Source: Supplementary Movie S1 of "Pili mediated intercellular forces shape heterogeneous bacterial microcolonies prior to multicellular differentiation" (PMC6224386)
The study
The authors film live N. gonorrhoeae (strain MS11 background) and study how the cells behave together during the first hours of contact. The bacteria carry type IV pili, thin appendages that extend and retract, can bind the pili of other cells and exert force. These are the only motility appendages of this species.

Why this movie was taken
It is the basic overview of the bacteria interacting with each other on a surface. The same field is shown twice: DIC (transmitted light) on the left, fluorescence on the right in greyscale. The fluorescence shows labelled bacteria; the exact strain and fluorophore are not stated for this movie, nor whether every cell is labelled. In the general protocol, suspended bacteria are spun down as single cells onto the bottom of a well and imaged with a 60X objective in an environmental chamber. No drug treatment is mentioned. The clock at top left appears to be hours:minutes, running from 00:00 to 02:55; 36 frames, so about 5 min apart. Scale bar (bottom right) 20 µm.

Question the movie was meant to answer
How do the arrangement and distribution of the bacteria change, if at all, over about 3 hours?

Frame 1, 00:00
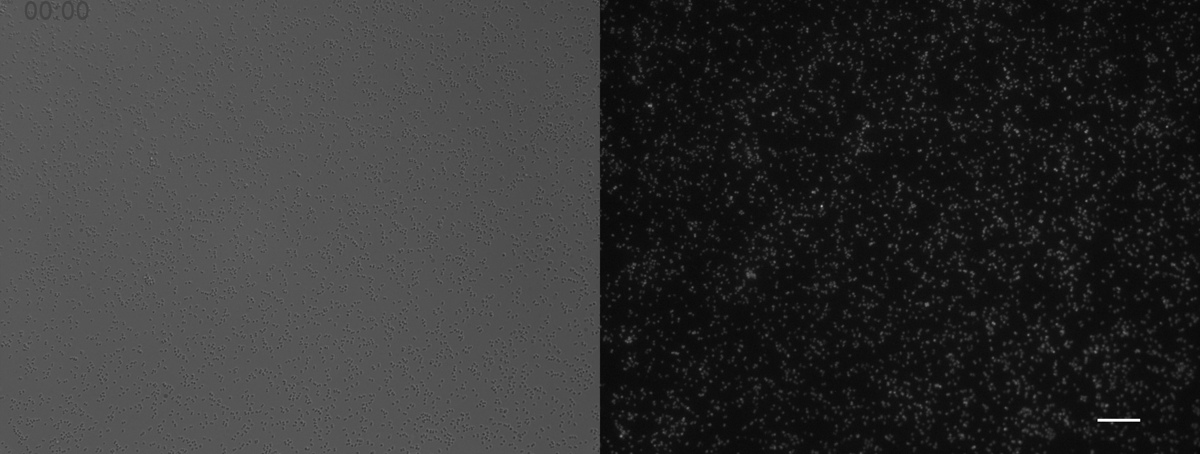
Gonococci, each roughly a micrometre across and often paired as diplococci after division, have just been brought to rest on the floor of a well. From other work, each cell carries several type IV pili, polymers of the pilin PilE that grow from the inner membrane and are pulled back by the retraction ATPase PilT, with forces around 100 pN. A pilus that grips the surface drags its own cell along (twitching motility); one that binds a neighbour's pili pulls the two cells together. The experiment therefore asks what thousands of cells do when each can haul on both substrate and neighbours, while possibly also dividing.

For now the population is dispersed. The fluorescent cells lie as separate dots and doublets in what looks like a single layer across the whole field, and DIC shows the same scatter of small bodies. The close-up shows short chains, loose groups and bare gaps, but no compact, many-celled clusters. That unevenness probably reflects chance settling during the spin, perhaps with a few early pilus contacts or undivided pairs; one frame cannot separate these. The pili themselves are not visible, so their activity will have to be inferred from how the cells move.

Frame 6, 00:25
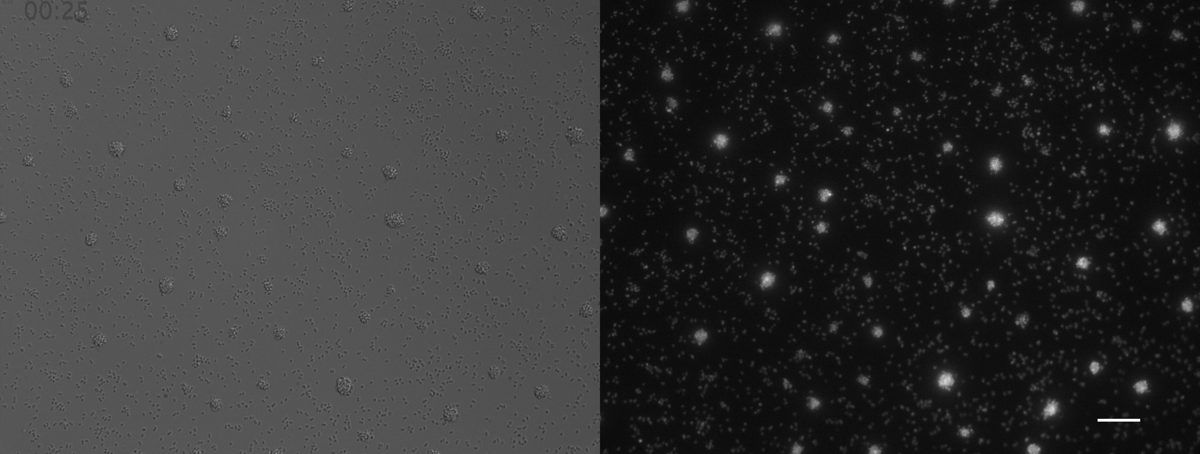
The gonococci are pulling themselves into microcolonies, and the process speeds up after a lag. At 5 min nearly all cells are still dispersed, and about half have not left their spot; a couple of compact clusters stand out at 10 min, several at 15, and dozens by 25, the largest nearly 10 µm across. The earliest arises about where a loose group lay at the start, so that group was probably a seed.

Recruitment must dominate, because gonococci take an hour or more to double, while the count of free cells falls by about 40% in 25 min, nearly all of it after 15 min. Probably, pili bind between cells and retract, reeling neighbours in; a larger cluster offers more pili, so capture accelerates. Clusters glow brightly because cells stack in depth, and DIC confirms rounded mounds.

Clusters also combine: two about 17 µm apart at 20 min are replaced by one larger, slightly elongated body at 25 min. The young clusters are mobile too, and about half of them shift by more than 5 µm between 20 and 25 min, some by 10–15 µm, while many single cells stay put and uncaptured.

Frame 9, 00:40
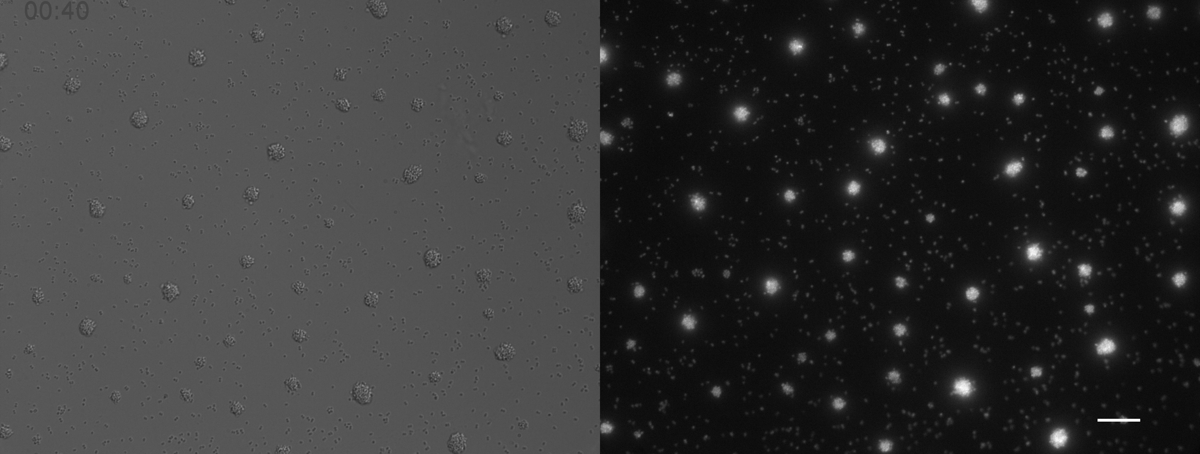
The microcolonies now grow by fusing as well as by capturing single gonococci. Two clusters about 25 µm apart at 25 min are replaced by one large, elongated body at 30 min. A pair about 14 µm apart merges by 35 min and is round by 40. Another pair, nearly 30 µm apart at 35 min, probably accounts for the elongated cluster in its place at 40.

These gaps exceed the typical reach of a pilus, one to two micrometres in other work (PMC4565587), so whole clusters probably crawl first, pili on their undersides pulling on the glass, and then reel each other in. Some clusters do shift 10–20 µm between frames. Rounding suggests that cells slide past one another as pilus bonds break and reform, much like a liquid drop minimising its surface. It need not mean thorough mixing: in a two-colour merger filmed in the same study, each population stays on its own side for over half an hour.

The free cells have halved since 25 min, and some loose groups have tightened into small new clusters. This continued seeding keeps the number of clusters near 50 despite the fusions, while the supply runs down.

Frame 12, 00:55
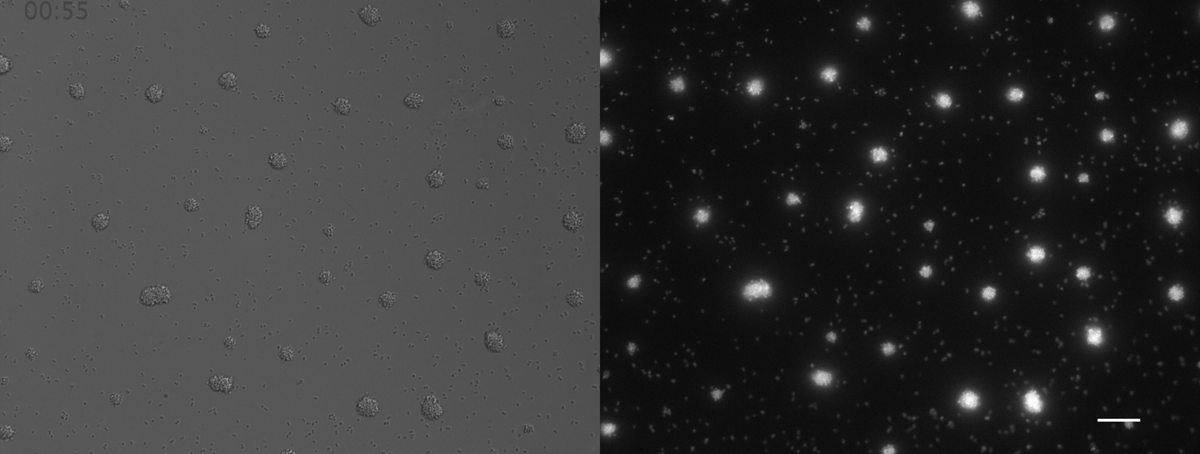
Fusion between whole microcolonies now drives most of the change, with the population falling from nearly 50 distinct clusters to just under 40 while the survivors grow. About five fusions fall between 50 and 55 min alone, some across gaps near 30 µm. Cell division could enlarge clusters but not reduce their number. One pair closes from about 43 µm to 37 and then 25 µm before touching at 55 min as a two-lobed body in both DIC and fluorescence. Most other clusters barely shift, so this approach is real crawling, not stage drift. The pairs start beyond normal pilus reach, so each colony probably wanders by an uneven tug-of-war of pili on the glass, and direct pulling begins only when they are close.

Fused colonies round up gradually: a large colony that took in a small neighbour by 45 min is still oval at 55, while the elongated cluster seen at 40 min is now nearly round. That supports liquid-like rearrangement through breakable pilus bonds. Free gonococci still fall by about 30% in these 15 min, yet many remain uncaptured, perhaps because they are poorly piliated or because fewer clusters now sweep the surface.

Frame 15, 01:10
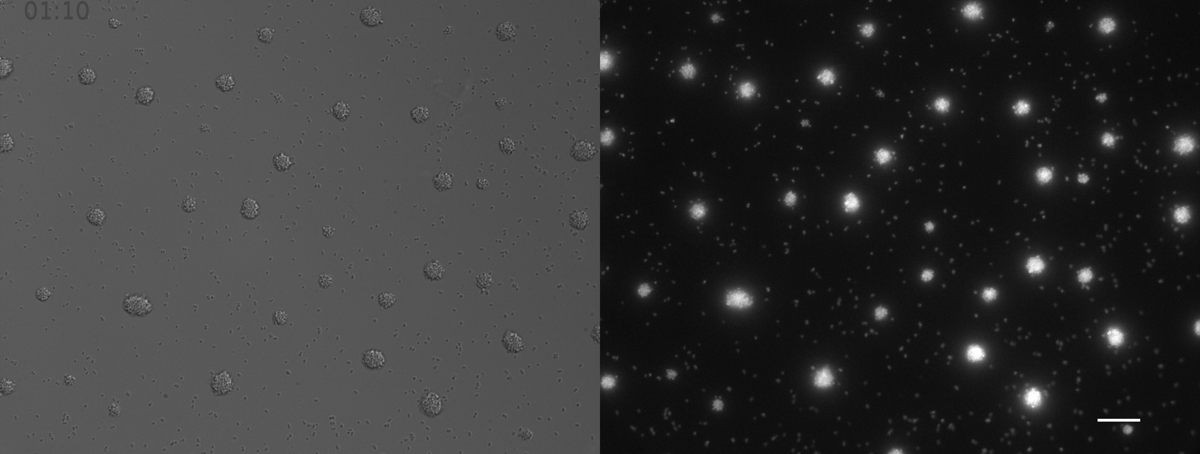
The microcolonies now mostly round up, and fusion has slowed: cluster number holds near 40, helped by a few entering at the edges. One merger is likely, where a small cluster about 23 µm from a larger one at 60 min is gone at 65 min, leaving a single body. The two-lobed colony from 55 min has compacted to a blunt oval, and several other oval colonies are now nearly round, supporting slow, liquid-like rearrangement through pilus bonds.

Crawling is intermittent. One large colony, barely moving until 60 min, lies about 22 µm away at 65 min, farther from its closest large neighbour, then almost stops. That fits an uneven pilus tug-of-war on the glass better than attraction between distant colonies.

Many uncaptured gonococci keep the same positions from frame to frame. Twitching cells typically move about a micrometre per second, so these are probably poorly piliated or firmly stuck, which strengthens the earlier suspicion that they resist recruitment.

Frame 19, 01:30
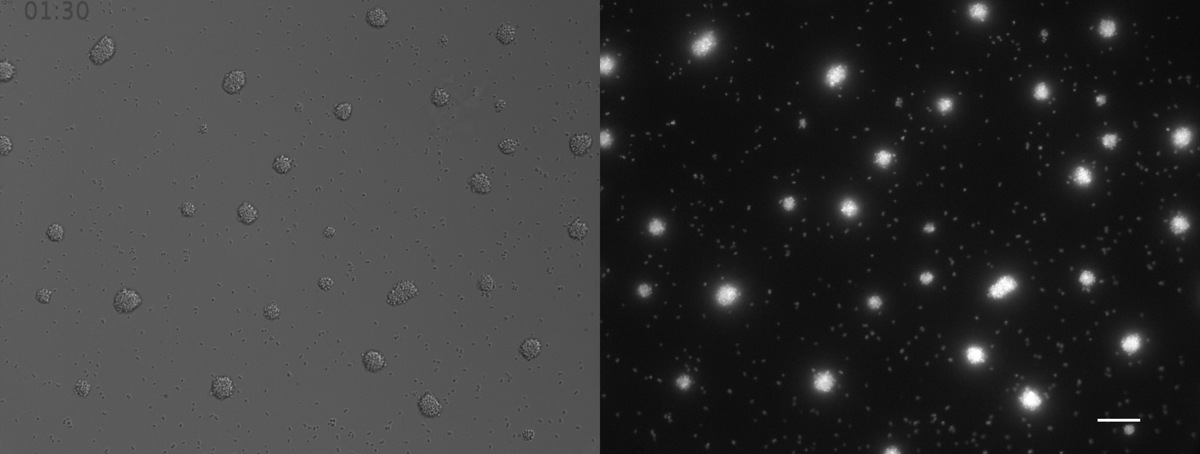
Fusion between microcolonies has resumed, so the slowdown in the last note was only a lull. Distinct clusters fall from about 40 to just over 30, and at least five mergers explain most of the loss; two clusters lost at the field edges may simply have left view.

The final approach is abrupt. One pair hovers 25–28 µm apart until 80 min, narrows to about 20 µm at 85 min, and is a single elongated body at 90 min. This fits wandering by pili on the glass, then rapid reeling-in once opposing pili bind. One merger appears to join three clusters, since a small one beside the pair vanishes at the same time.

Rounding depends on the partners. A small colony joining a larger one makes a lemon shape at 75 min and is nearly round by 80, whereas colonies of more similar size stay oval for at least 5 min, probably because more cells must swap neighbours. The large oval from 70 min has also rounded up. Many free gonococci still hold their positions, again suggesting weak piliation or firm attachment.

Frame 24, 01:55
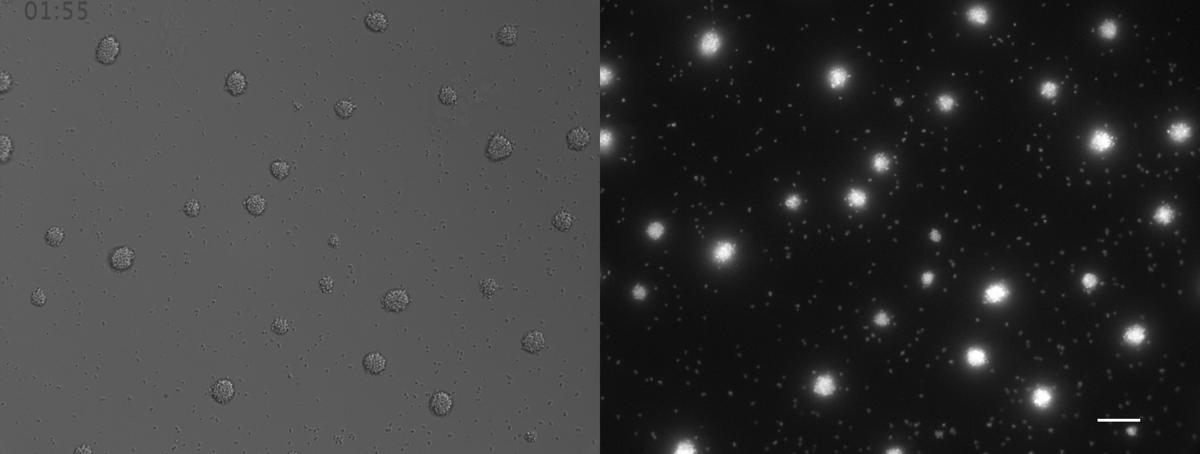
Microcolony fusion has slowed again, and each event now mostly adds a small partner to a large colony: distinct clusters fall only from about 32 to 29. One pair about 21 µm apart at 90 min is a two-lobed body by 95 and nearly round by 110. A small cluster nearby then vanishes, probably captured. Another small group crawls about 25 µm in 5 min and disappears beside two colonies, its likely captors.

Crawling is still bursty. One large colony barely moves until 105 min, then shifts about 16 µm onto a loose group of cells, which is no longer seen separately. Its pili may have bound those cells, but a chance tug-of-war on the glass is equally possible.

The elongated colony formed at 90 min shortens gradually and is only slightly oval by 115, so fusions between similar partners relax over about 20 min, as expected if many pilus bonds must break and reform. Two neighbouring colonies have closed from about 29 to 20 µm without touching.

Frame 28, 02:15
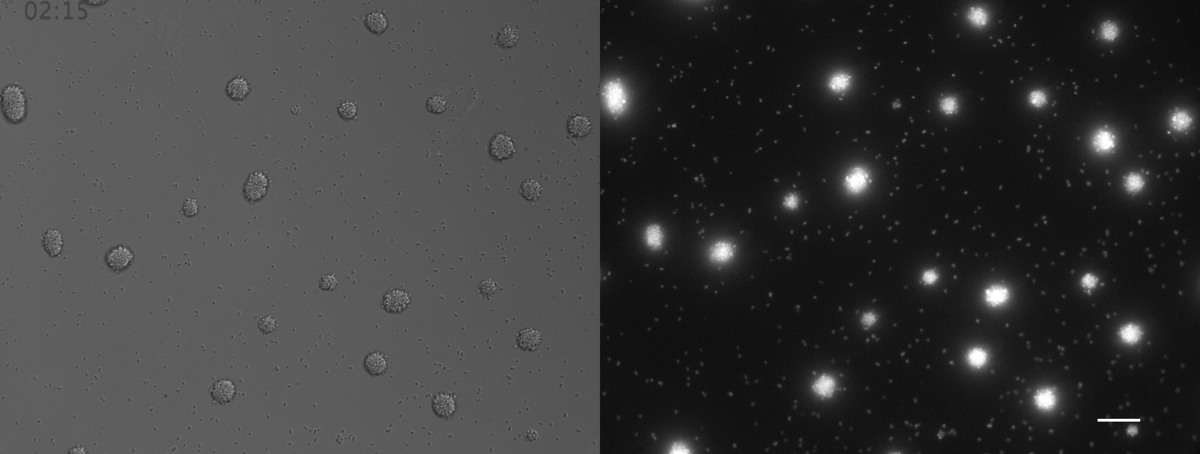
Fusion between similar-sized microcolonies has picked up again, cutting distinct clusters from about 29 to about 24. The pair last seen 20 µm apart is one elongated body by 120 min. Another pair, at the field edge, closes a gap of about 30 µm in the same 5 min. A small cluster also vanishes then, probably captured by a colony about 20 µm away. One large colony crawls mostly out of view, so that loss is not fusion.

A third pair shows who moves: the smaller colony crosses from about 30 to 25 µm by 125 min while the larger stays put, and by 130 min they form a pear shape tapering at the smaller partner's end. Probably the larger colony has more pili gripping the glass and resists being dragged.

By 135 min that pear is a shorter oval, yet the edge colony is still clearly elongated after 15 min, perhaps because larger masses need more bond-breaking to relax. Many free gonococci still hold their positions.

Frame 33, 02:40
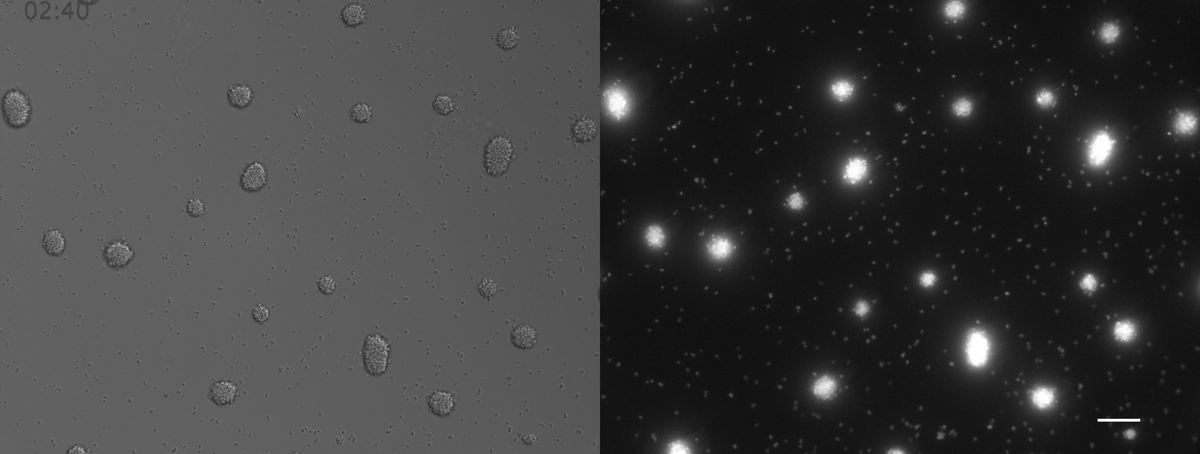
Two pairs of sizeable microcolonies fuse between 145 and 150 min, explaining a drop from about 24 to 22 clusters with almost no other turnover. In one pair the smaller colony first wanders away, widening the gap from about 24 to 35 µm, then returns to 30 µm before merging. That reversal argues against steady long-range attraction and supports random pilus-driven crawling, followed by a quick pull once opposing pili meet.

The other pair closes from about 30 to 26 µm, then fuses near the smaller partner's position, so the larger colony must have travelled most of the way. This weakens my suggestion that larger colonies resist being dragged; which one moves probably depends on how their pili happen to grip the glass.

Both new colonies are still elongated after 10 min, and the edge colony remains oval about 40 min after fusing. Relaxation can thus greatly outlast the earlier 20 min, probably because cells in larger masses must rearrange over longer distances, although stronger pilus bonding could also slow it.

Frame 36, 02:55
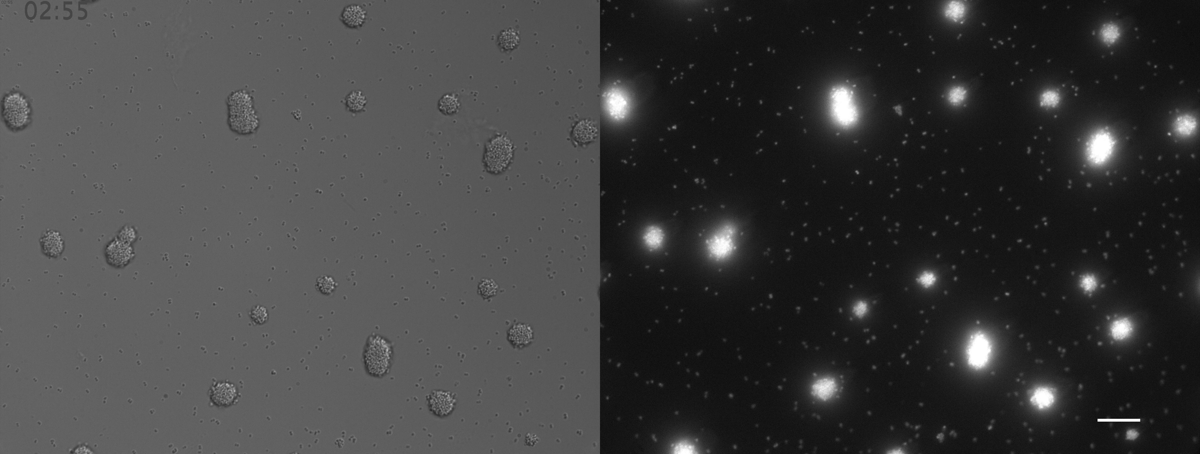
The microcolonies are still coarsening by fusion as the movie ends: two more pairs join by 175 min, cutting distinct clusters from about 22 to 20. One pair of sizeable colonies stays about 38 µm apart until 165 min, closes to 28 µm at 170, then forms a waisted, peanut-shaped body near the smaller partner's position, so the larger colony again made most of the journey. In the other pair, still about 41 µm apart at 170 min, the smaller colony crosses roughly 30 µm in 5 min and sits as a distinct bud on a nearly stationary large one. Size therefore does not decide which partner moves, supporting chance pilus grip on the glass. These are exceptions, since the typical colony now shifts only about half a micrometre in 5 min; colonies also lose mobility as they grow in other work (PMC4565587).

The two elongated colonies formed by 150 min have only shortened slightly, so relaxation remains slow.

Over three hours, a dispersed layer has become about 20 dense microcolonies. Isolated colonies that fused with no visible cluster have also enlarged, their footprint growing about 1.5-fold in the last 100 min or so. The few free cells lost meanwhile seem too few to supply this, so cells are probably dividing inside, although flattening could add. Many single gonococci still hold their positions, most of the remaining ones for two hours, probably weakly piliated or stuck.

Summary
Gonococci pull themselves from a scattered layer into dense microcolonies, which then coarsen by fusing. At 00:00 the cells lie singly or as diplococci. The first compact clusters appear at 10 min, and dozens are present by 25 min as free cells fall by about 40%, faster than division could explain. Whole microcolonies also crawl together and merge, from 25 min on: distinct clusters fall from nearly 50 at 40 min to just over 30 at 90, 24 at 135 and about 20 at 175, in bursts separated by lulls. Fused pairs begin two-lobed or elongated and round up, quickly when small and over tens of minutes when large. Isolated colonies that fuse with no visible cluster also enlarge about 1.5-fold in footprint over the last 100 min or so, probably by cell division.

In other work, type IV pili bind between cells and to the surface, then retract through PilT, and cells lacking PilT are nonmotile and form no true microcolonies (PMC5142622). Pili are invisible here, but they are this species' only motility appendages, so they probably drive both crawling and capture, while breakable pilus bonds would let cells rearrange like a viscous liquid.

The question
The arrangement changes profoundly, and the movie answers this clearly at the descriptive level. The bacteria go from a dispersed layer (00:00) to many small, mostly round microcolonies among thinned-out single cells (00:40), then to fewer, larger and more widely spaced colonies (01:30, 02:15). At 02:55 fusion is still under way, with waisted and budded pairs present, so no endpoint was reached.

The mechanism is answered only partly. Without visible pili, a pilus mutant or tracking of cells inside colonies, the movie cannot prove that retraction does the work. Division probably adds to late colony growth, but footprints alone cannot separate it from flattening or give an exact rate. Five-minute intervals also miss the moment of contact, and this is one field.

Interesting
1. Large fused colonies relax slowly. Small mergers round within 5–20 min, yet the edge colony was still oval 55 min after fusing. Size probably matters, and simulations predict that relaxation time rises with colony surface area (PMC8132470), but bonds may also strengthen with age; I am moderately sure of the trend. In the same study's two-colour merger the populations stay on their own sides for over half an hour, so rounding happens with little mixing. Compare equal-sized fusions at early and late times, with normal and altered pilus retraction.

2. Many single gonococci stay uncaptured and hold their positions to the end. Of roughly 400 left, about two thirds were already in place at 55 min. They could be poorly piliated, perhaps through pilin variation, or firmly stuck, or simply out of reach. I am confident they persist, unsure why. Label pili on live cells, or recover free and aggregated cells and compare piliation and *pilE* sequence.

3. Microcolonies crawl in bursts, sometimes 20–30 µm in 5 min, and either partner may travel, yet typical movement fades as they grow: about 3–6 µm in 5 min between 20 and 40 min, about 1 µm through the middle of the movie, and half that after 145 min. This suggests chance imbalance among surface-bound pili that averages out in larger colonies, though fluid flow could contribute to single jumps; I am moderately sure. Track colonies at second intervals, with a *pilT* mutant and passive beads as controls.

